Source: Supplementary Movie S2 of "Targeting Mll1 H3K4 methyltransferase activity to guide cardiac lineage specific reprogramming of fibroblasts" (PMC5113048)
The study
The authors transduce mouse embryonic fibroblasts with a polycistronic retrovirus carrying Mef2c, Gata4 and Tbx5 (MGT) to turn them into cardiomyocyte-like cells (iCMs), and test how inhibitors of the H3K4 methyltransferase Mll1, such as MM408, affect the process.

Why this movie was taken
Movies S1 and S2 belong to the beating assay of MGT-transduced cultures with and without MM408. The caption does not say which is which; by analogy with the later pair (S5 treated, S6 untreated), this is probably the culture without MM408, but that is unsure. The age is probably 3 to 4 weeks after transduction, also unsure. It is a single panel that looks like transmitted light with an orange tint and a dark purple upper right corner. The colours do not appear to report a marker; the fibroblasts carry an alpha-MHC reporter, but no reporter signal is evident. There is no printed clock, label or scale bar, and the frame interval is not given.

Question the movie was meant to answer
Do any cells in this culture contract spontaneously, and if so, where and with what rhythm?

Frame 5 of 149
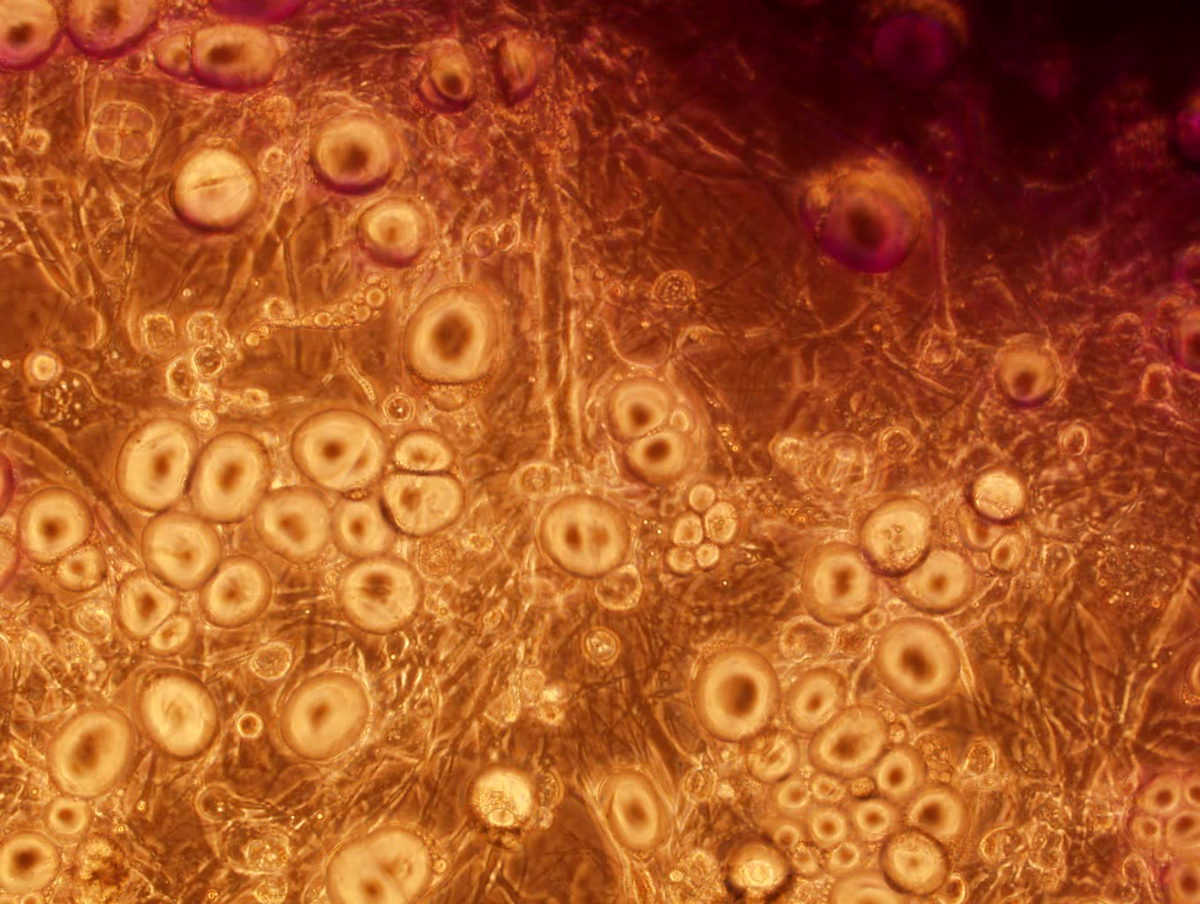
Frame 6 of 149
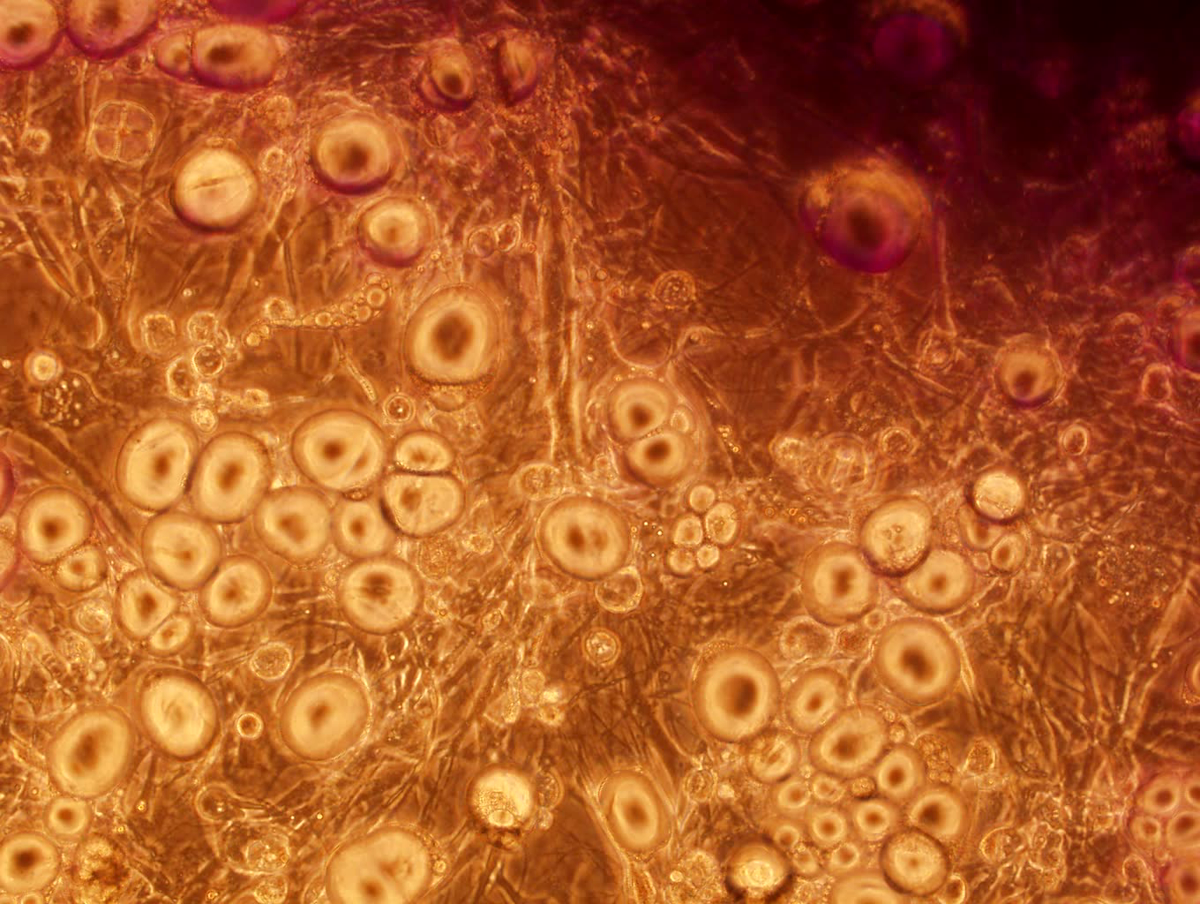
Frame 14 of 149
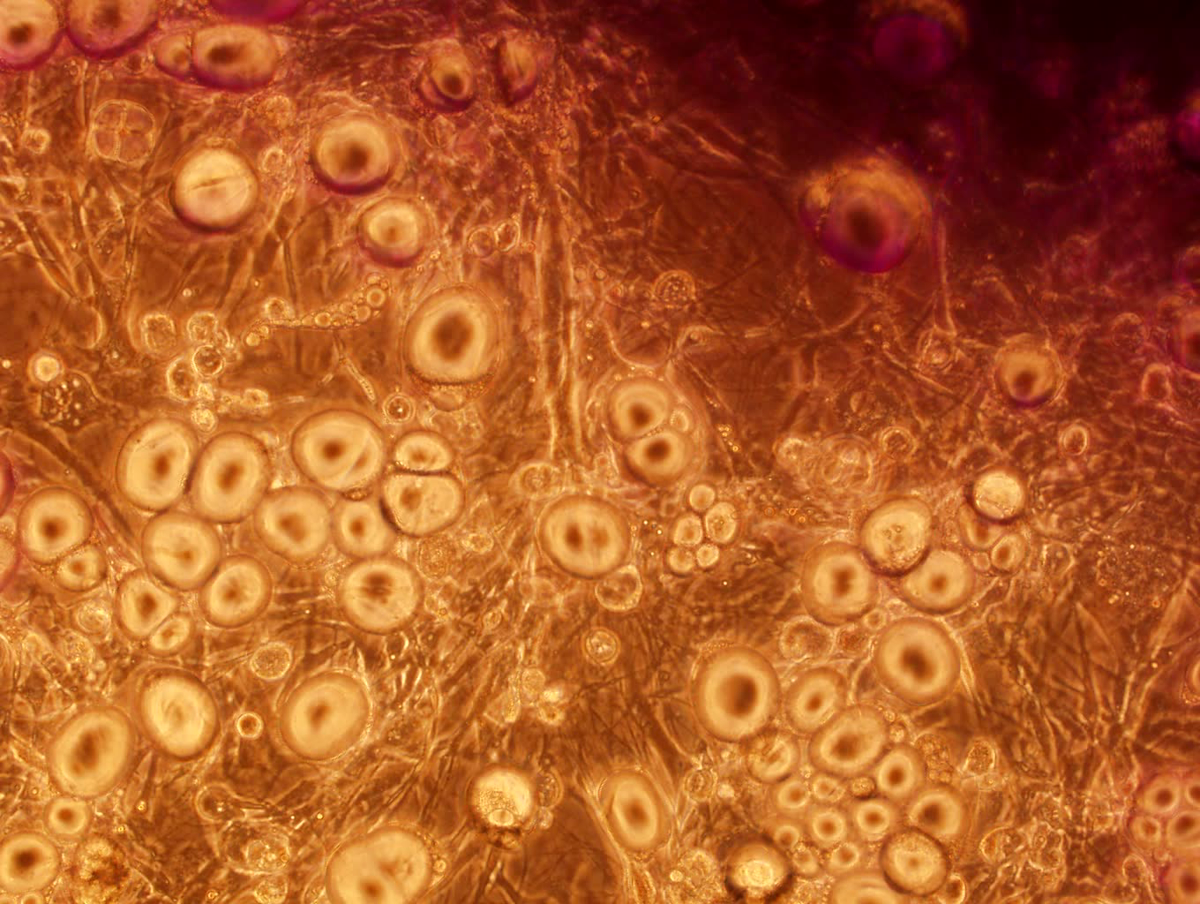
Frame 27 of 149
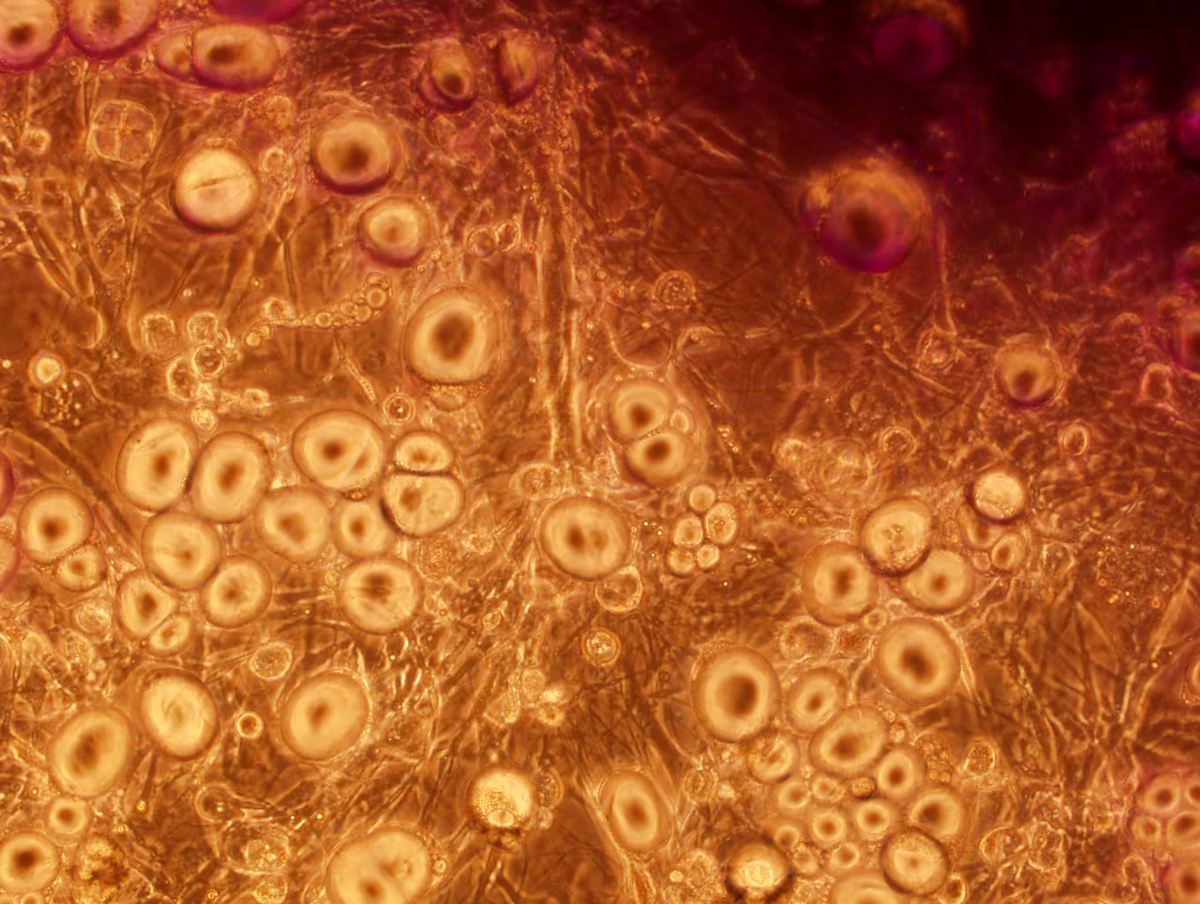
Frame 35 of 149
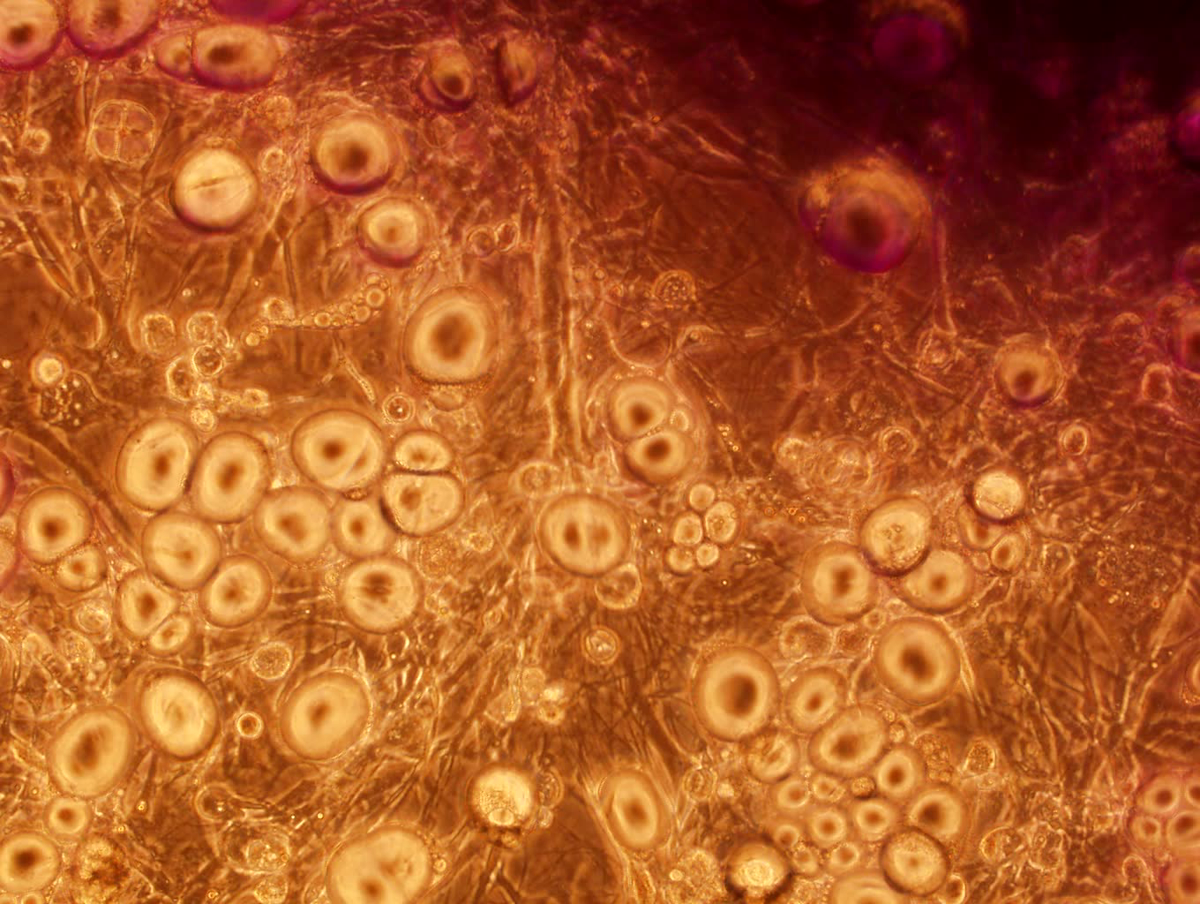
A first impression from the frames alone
One near-regular contractile source runs through the whole movie. Seen (per the notes): 50 strokes, mean interval about 3.0 frames, recoil nearly complete within one frame. Tissue at both ends of the bundle moves inward, and motion fades with distance at the same frames. Established: spontaneous beating is rare in MGT-type reprogramming, so a stable source is a meaningful outcome, especially if this is the culture without inhibitor. Inference: at least one cell has working excitation-contraction coupling and its own pacemaker. With only three frames per cycle, a faster true beat aliased to this spacing cannot be excluded.

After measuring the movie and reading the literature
One beating strand, caught once per three frames
One strand in an untreated culture of reprogrammed fibroblasts pulls on its surroundings throughout the movie, as the paper's caption says, but the camera is too slow for the beat, so neither its true rate nor the changing strength of its strokes can be read from the frames.

What cannot be tested comes first. The frame interval is not given, so the beat has no rate in minutes; no marker, calcium or voltage signal exists for this strand; and the number of cells in it is unknown.

What is seen is clear. In this one movie, one strand contracts from start to end. Its two ends approach each other, the droplet below is drawn up by about two half-resolution pixels, and far areas on the right stay still. Four regions share one timing at correlations of 0.99 or better. The other transmitted-light movies also contract, 3 of 3, but none shows the three-frame lock.

The first reader's 50 strokes are too many. I find 42 above a tenth of full size and 45 above a twentieth, with 38 of 41 intervals at three frames. About 49 cycles is an inference that fills two blank stretches, where only about six faint on-grid peaks are left.

An exact three-frame grid suggests video compression. Against this, the stroke frame shifts along the cycle, fades at 100-116 and returns, and only the strand moves.

The best account is a strobe effect. Of 20 half-size strokes, 5 are blurred and 15 sharp, while a static area stays sharp in all 20. If the blurred ones catch a fast upstroke, they should border empty frames: 4 of 5 do, against 0 of 15 sharp ones. The blur cut was chosen after the fact, full strokes also lose some detail, and frame 96 does not fit, so this is good but not decisive. On this reading stroke size tells when the shutter opened, not how hard the cells pulled. The frame after a stroke keeps slightly more displacement than the frame before in 39 of 39, against 22 of 39 in the control, which favours one third of a cycle per frame over two thirds. Four thirds remains possible, and why the mean is exactly three is unexplained.

So a contracting source is supported, while a single cell, a pacemaker of its own, and working calcium coupling are untested.

The source paper already has the main point: the S2 caption says spontaneous contractions of iCMs from MEFs without treatment at 4 weeks, and Figure 3d counts about 20 beating loci per untreated well against 92 with MM408 and none in MEF. No figure or supplementary figure plots a rhythm. M-G-T beating is also reported in PMC6800441. What is left is a caution: rates and stroke strengths should not be read from this movie.

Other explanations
1. Codec or frame-order artefact (2%). For: exact three-frame grid. Against: changes remainder, stays in one strand, lock seen in 0 of 3 other movies.
2. Stage, focus or medium (<1%). Against: far areas still, control detail unchanged.
3. Faster true beat, 4/3 cycles per frame or more (15%). For: frame interval unknown. Against: needs a still briefer contraction; not excluded.
4. Real pauses at 42-50 and 100-116 (10%). For: S6 has real pauses. Against: faint on-grid peaks.
5. Real changes of contraction strength behind the changing strokes (10%, may coexist). For: not directly tested. Against: blurred and sharp classes ordered as a strobe predicts, 4 of 5 against 0 of 15.
6. Non-cardiac contractile cells (3%). For: no marker in this field. Against: brief rhythmic strokes; caption calls them iCMs; 0 beating loci plotted for MEF.
7. Beat locked to the camera or light (3%). For: mean 3.00. Against: phase wanders both ways.

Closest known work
Nearest: PMC5113048 (opened), same movie and same claim of spontaneous contraction, with loci counted. Left over: the rhythm of one undersampled strand and the strobe account of stroke size, a measurement caveat more than biology.
PMC6800441 (opened, passages): M-G-T MEFs also beat from about day 12-13, counted as loci at day 18; no rhythm in passages read.
PMC4579788 (opened, passages): GHMT MEFs, about 200 beating cells per cm2 at 4 weeks; other cocktail.
PMC3660533 (opened, passages): related factor sets gave calcium oscillations without significant contraction.
PMC9178357 (opened, passages): cilia beat frequency misread at low frame rate; same sampling problem, other system.
PMC7072587 (opened): keyword search for beating found nothing.

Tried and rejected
- Coded-order frame shuffling: rejected, rest frames always return to one baseline.
- First periodogram missed beats in S1, S5 and S6 because drifting debris dominated; after removing slow drift it found them.
- First baseline correction failed at frame 1 and at the last frames (-0.22 at 147); redone in a check, where frames 142-149 return to 0.
- In a check the frame after exceeded the frame before in 40 of 41 strokes; edges excluded and redone it is 39 of 39.
- Bottom-left 'control' follows the strokes at 0.98 or better: pulled tissue, not a null. The right-hand control correlates at -0.2 and is noisy (scatter 0.15).
- Second source in S2: strongest residuals off the strand have weak low-frequency peaks (share 0.08 or less) and look like debris; strand tiles themselves leave residual structure at 0.33. A weak or synchronous second source is not excluded.
- Shifted stroke signal still passes in 29 of 660 tiles at one frame, as a periodic signal would.
- No beat rate found in iCM papers read; no recording speed in the files.

